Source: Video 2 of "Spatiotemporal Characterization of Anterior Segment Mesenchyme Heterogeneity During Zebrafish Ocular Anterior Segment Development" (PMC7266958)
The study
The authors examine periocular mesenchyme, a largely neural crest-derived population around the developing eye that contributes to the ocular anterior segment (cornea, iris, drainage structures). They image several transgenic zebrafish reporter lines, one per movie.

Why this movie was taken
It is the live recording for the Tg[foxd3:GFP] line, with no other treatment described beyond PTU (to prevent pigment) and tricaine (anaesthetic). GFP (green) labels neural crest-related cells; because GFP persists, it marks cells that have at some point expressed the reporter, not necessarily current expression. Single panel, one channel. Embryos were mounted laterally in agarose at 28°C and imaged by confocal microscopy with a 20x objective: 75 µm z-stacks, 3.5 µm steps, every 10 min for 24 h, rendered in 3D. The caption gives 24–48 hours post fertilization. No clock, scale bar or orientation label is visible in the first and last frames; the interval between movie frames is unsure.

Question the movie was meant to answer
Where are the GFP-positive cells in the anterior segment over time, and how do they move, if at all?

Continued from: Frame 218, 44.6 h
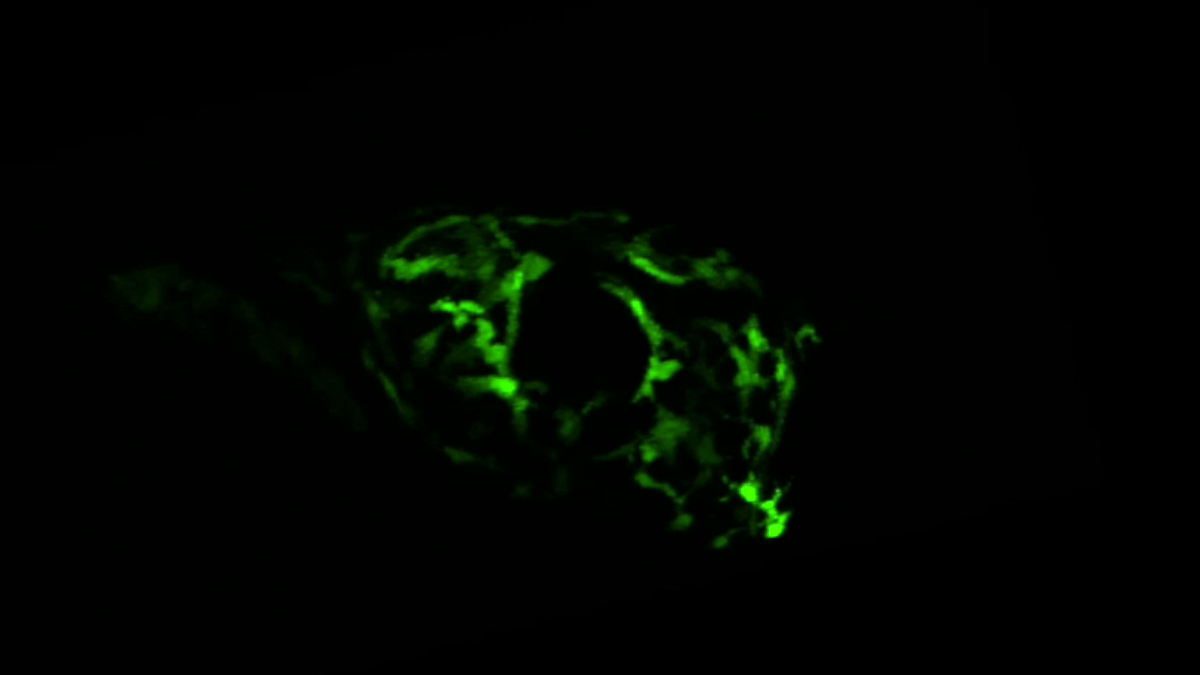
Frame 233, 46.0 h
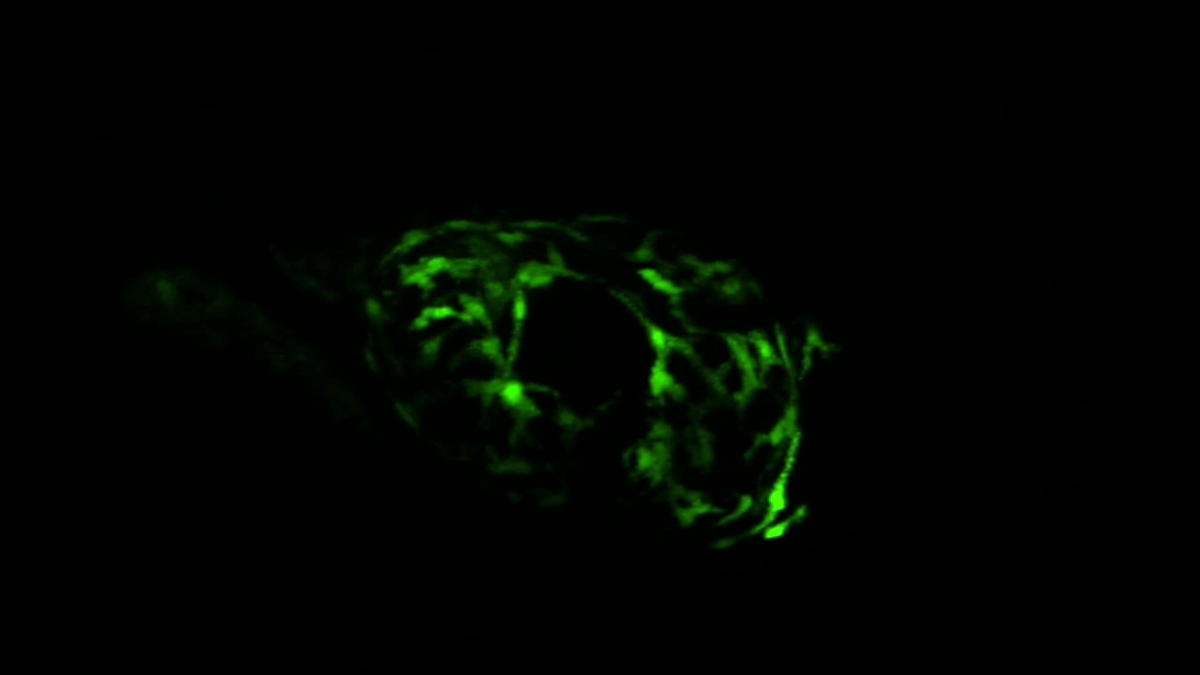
Foxd3-history cells are closing the upper gap around the presumed lens edge and relinking the far rim collar. At the top, a process from the top mass grew along the border by 45.1 h and nearly meets the thin arm left trailing by the descending cell, whose bulk had slid downward by 45.5 h. That cell also lengthened a side branch outward, almost to cells near the rim. The mass below it reached down to a compact lower body at 45.1 h, then shortened by 46.0 h, reopening a gap. This lower body lay against a broad, dimmer patch that was already present, and by 45.5 h the two could no longer be told apart, so the patch is probably several overlapping cells.

Along the rim, a compacted bright cell sent a beaded process back upstream from 45.5 h, meeting by 46.0 h a rim cell whose bulk had moved toward it. Contraction was therefore a pause before repolarisation, now reversed in direction.

At the near shoulder, the bright lower cell rounded but kept fine radiating arms, which argues against mitosis. The centre remains empty of bright cells.

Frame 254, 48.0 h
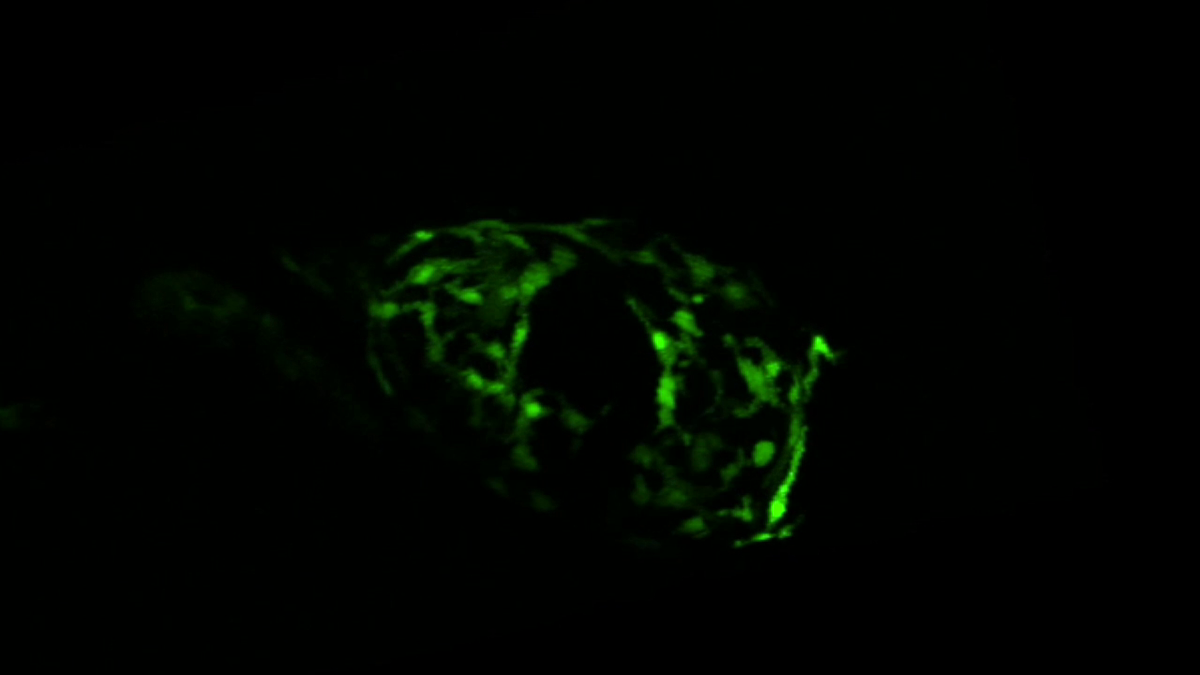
Foxd3-history cells end the film as a mobile, incomplete ring around the presumed lens edge, with cells between that ring and the rim still changing shape. At the top, the process from the top mass had withdrawn by 47.0 h and the opposing arm later shortened, so the closing gap I described reopened. On the far border, the mass lengthened downward until about 47.3 h, while the broad patch below resolved into fainter, separate bodies, as expected if several cells overlapped there.

Along the far rim, a branched cell extended inward by 46.4 h, and a detached spindle lay along that path by 46.9 h. By 48.0 h it was a smooth oval, suggesting contraction or preparation for division. At the near shoulder, the bright lower cell shifted farther down the border, while another stretched outward and apparently reached the rim by 47.0 h. Fainter cells lie along the near and ventral margins.

The centre remains empty of labelled cells, although unlabelled mesenchyme would be invisible. Foxd3-history cells thus colonised the eye margin through reversible, individual movements and probable local division.

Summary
Periocular mesenchyme colonises the anterior eye as individual cells that extend a process, pull the body along it, and often retreat. Foxd3-history cells began at 24.0 h as a few bright cells along an arc of the eye rim, probably dorsal because the faint optic cup opens opposite it at a gap that fits the choroid fissure. A cluster lay just outside. The cells mostly changed shape until about 29 h, when they formed a discontinuous collar. Bodies moved inward from both sides by 31.7 h, while others travelled along the rim, bright on the far flank and faint on the near one. Two probable divisions on the far side, of the leader at about 36.4 h and of an inner cell at 39.3–39.8 h, suggest that proliferation added cells, although GFP accumulation and entry into the imaged volume could also raise the count. Dim cells briefly bridged the ventral border of the presumed lens at 39.3–39.8 h, and brighter cells lined both sides almost continuously by 44.6 h. Contacts kept forming and breaking, so the final ring was mobile and incomplete. Actin-driven protrusion and actomyosin contraction probably power these movements but were not imaged.

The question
Partly answered. GFP-positive cells start along the dorsal rim (24.0 h), enter the margin from both sides (31.7 h), extend the collar around both flanks and occupy the space inside it (36.4 h), and line the border of the empty centre (40.8 h), where they remain at the end. They do move: along the rim, inward and back, singly or briefly in file, without crossing the centre. This matches the late crest wave that enters the zebrafish anterior eye over the dorsal rim as single cells (PMC7323998). Some routes are sustained: in the authors' tracking movie of this embryo, the compact body beside the outer cluster ends at the near lower lens border, a cell from the top mass descends the far border, and the leader's faint companion travels along the ventral border. Clock times are nominal. The film holds 51 distinct images, about 28 min apart if it spans 24 h, and the tracking movie matches them step for step, then continues for more than 30 further steps. Either this film stops before 48 h or tracking runs past it, so absolute speeds are unknown. Persistent GFP shows foxd3 history rather than current expression, so final fates and unlabelled mesenchyme remain unknown.

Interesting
1. Signal over the presumed lens stays at background throughout, while cells line its edge from 40.8 h. Histology shows flattened mesenchyme behind the zebrafish cornea by 36 hpf (PMC1183199), so those cells may lack a foxd3 history, or this film may be younger than its clock. Removing the lens disrupts anterior segment formation (PMC7323998), so the lens may supply an organising or adhesive edge rather than only a barrier. Exclusion is fairly certain for labelled cells, its cause is not. Test with a lens marker, a pan-crest reporter, lens ablation and longer imaging.

2. Neighbours touch, then separate or withdraw processes (34.1, 36.4, 41.7 h). Contact inhibition of locomotion, known in amphibian and zebrafish neural crest (PMC5536867), could space them around the margin. Confidence is moderate, since overlap in depth can mimic contact. Test with mosaic membrane and actin reporters, faster imaging, and cadherin or Rho/Rac perturbation, comparing cell turning after contacts with turning without them.

3. A cell inside the far rim is a sphere at 39.3 h, a pair at 39.8 h, and dispersed by 40.8 h. The leader is replaced at 36.4 h by two bodies holding about nine-tenths of its measured signal. Local division may supply anterior cells alongside migration, as histological work proposed for zebrafish (PMC1183199). Confidence is moderate for the sphere, lower for the leader and low for the overall contribution. Test with a nuclear histone reporter, phospho-histone H3 staining and photoconverted lineage tracing.

